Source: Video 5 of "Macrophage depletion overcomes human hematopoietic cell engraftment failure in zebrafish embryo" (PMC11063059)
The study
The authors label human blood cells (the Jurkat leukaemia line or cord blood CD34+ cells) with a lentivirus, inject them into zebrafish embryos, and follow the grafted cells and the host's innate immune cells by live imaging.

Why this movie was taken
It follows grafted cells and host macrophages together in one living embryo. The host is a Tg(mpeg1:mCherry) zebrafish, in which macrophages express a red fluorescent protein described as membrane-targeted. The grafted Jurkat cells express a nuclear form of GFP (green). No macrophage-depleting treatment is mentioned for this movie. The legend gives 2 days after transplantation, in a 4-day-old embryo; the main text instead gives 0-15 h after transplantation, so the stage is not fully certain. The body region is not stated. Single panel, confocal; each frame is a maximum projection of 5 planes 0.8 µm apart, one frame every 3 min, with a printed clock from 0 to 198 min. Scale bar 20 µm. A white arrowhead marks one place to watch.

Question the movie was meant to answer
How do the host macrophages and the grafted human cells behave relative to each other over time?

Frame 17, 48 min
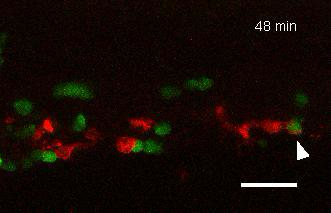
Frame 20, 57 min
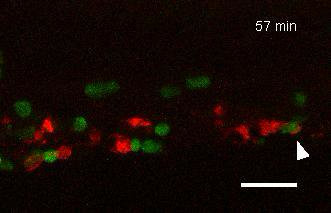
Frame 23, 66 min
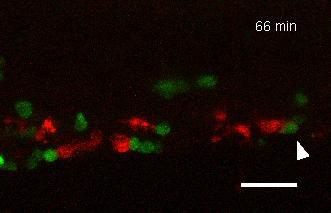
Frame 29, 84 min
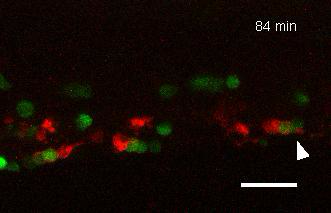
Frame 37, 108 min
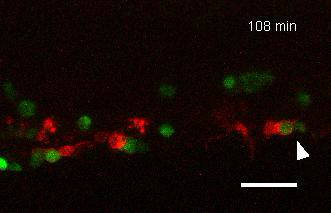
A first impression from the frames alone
The enclosed nucleus may be one part of an originally single GFP-positive body, with a dimmer part left outside. The frames show one compact GFP-positive nucleus at the arrowhead at the start. It lengthens toward the macrophage body at about 54-57 min. From about 84-99 min there are two bodies: a brighter one displaced about 4 µm toward the macrophage and rimmed by mCherry, and a dimmer one near the starting position, outside the rim. The notes treat the dim body as a second cell, but its late appearance where the nucleus first lay is unexplained. Inference: the macrophage may have drawn out and separated part of the nucleus or cell (a large bite), or a second cell had been hidden behind the first and was uncovered. The first option would mean partial engulfment rather than whole-cell uptake.

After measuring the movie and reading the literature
Dim green "leftover" was visible from the start
A zebrafish macrophage seemed to split one human leukaemia nucleus in two, but the dim green part left outside is measurable beside the bright part from the first frame, so it was not newly made, although the movie cannot show whether the two parts were ever joined.

One thing cannot be settled: whether the bright and dim green bodies at the arrowhead were ever joined. Before frame 35 no gap is seen in 16 of 17 windows, but two separate blobs this size and this close would show none either. The separate planes are not available. Everything below concerns one pair in one movie.

The proposal was that a macrophage drew out one compact Jurkat nucleus and left a dim piece outside, a large bite rather than whole uptake. The end state is real: a bright nucleus about 4 µm from its start, with red signal rising about fourfold on its far side, and a dim body with little red.

The start was misread. The dim body does not appear late. Ten pixels above the bright peak, green signal is 23-41 grey levels in all 16 of the first 16 frames. The same offset on an isolated cell gives 6-10, and on the enclosed body late in the film 0-11. At its fixed position the dim body measures 16-27 in all 11 frames from 17 to 27, before the supposed separation. The shoulder is visible by eye.

The GFP budget mostly agrees. The bright part keeps 92% of its early signal with no loss of area, and the dim part has about 3,400 units early and 3,800 late. Some numbers go the other way. The 5-12% fall in the bright part is outside its sampling range, and the one usable control cell did not fade, so bleaching is not a proven cause. The dim signal dips, then peaks when the bodies touch at 81-96 min; focus or fit overlap could do this, and so could a little transfer. If the two parts are summed as one object, the enclosed part is only 73% of it.

The best reading is uptake of the bright nucleus beside a dim body present throughout, about 82% likely as a separate object. Its identity as another Jurkat nucleus is inferred; an older fragment is possible, since Jurkat nuclei fragment in Video 4. A lobed nucleus losing its main part remains at about 9%. Complete internalisation is not tested.

The source paper shows this pair in Fig. 3K as phagocytosis, and the 42-min panel already contains the dim cap. Small partial uptake by zebrafish macrophages is known for host blood stem cells, and nibbling of Jurkat cells in culture is known. Nothing new is left. The newly made fragment is not real, because the dim body precedes the event said to make it.

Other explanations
1. Lobed single nucleus, main part engulfed and a pre-existing lobe left behind. For: no resolved gap before frame 35, and the enclosed part is 73% of the summed early flux. Against: the dim part stays near its place while the bright part moves, with fitted separation growing from 8-10 to 11-12 px by frames 19-26; the gap test cannot decide. About 9%.

2. New large bite from one compact nucleus at 54-99 min, as first written. For: elongation at 54-60 min, contact at 81-96 min. Against: the dim part predates it, and the bright part does not lose about a quarter of its flux. About 3%.

3. Minor GFP transfer during contact at 81-96 min, between two separate bodies. For: bright falls 5-12% against the early period and the dim part gains 1,584 over mid. Against: late/mid bright = 0.976, consistent with no loss; focus change is simpler. Possible, not shown.

4. Separate from the start, but an older fragment and not a cell. For: Video 4 shows fragmentation; the body is small and dim. Against: it stays a single body to the end. About 20%, contained within the 82%.

5. Artefact or host autofluorescence. Against: late red over the dim body is 6 while its green amplitude is about 40. A few per cent.

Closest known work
Nearest: PMC11063059 (source, passages and figures opened): the same event, shown as phagocytosis. Nothing is left as new.
PMC9524573 (passages opened): in zebrafish CHT, macrophages 'groom' (small portion taken, cell intact) or 'doom' (fully engulf) host blood stem cells. Partial uptake is thus known in this fish; targets differ.
PMC12716991 (passages opened): cultured macrophages both nibble and fully engulf antibody-coated Jurkat cells; bites are small surface pieces.
PMC5124743 (passages opened): zebrafish microglia engulf human HT1080 cells but not U87/U251.
PMC4553390 (passages opened): zebrafish microglia engulf neuron somata in 27 min on average.
PMC7895829 (passages opened): zebrafish xenografts of colorectal cancer cells, higher phagocytic activity in the cleared line.

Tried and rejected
Free two-Gaussian fits per frame sometimes cut the bright nucleus into halves; replaced by constrained fits with synthetic controls. A heavier version gave no output. First shoulder z-test: 3/16 early frames above 3 SD, with overly variable background patches; redone. On the redone test the 5-SD cut alone is too permissive: the isolated cell passes 18/18 and the late enclosed body 15/34 through ordinary blur, so I rely on the non-overlapping grey-level ranges. Gap test: no power before frame 35. Bleaching controls: two of three tracks wandered; the third did not fade, so my earlier argument that bleaching covers the 8% fall is withdrawn. Total box GFP (15,775 to 14,417) cannot discriminate. A second pair near (150,148) has two or three green bodies in a row and was not resolved or counted.

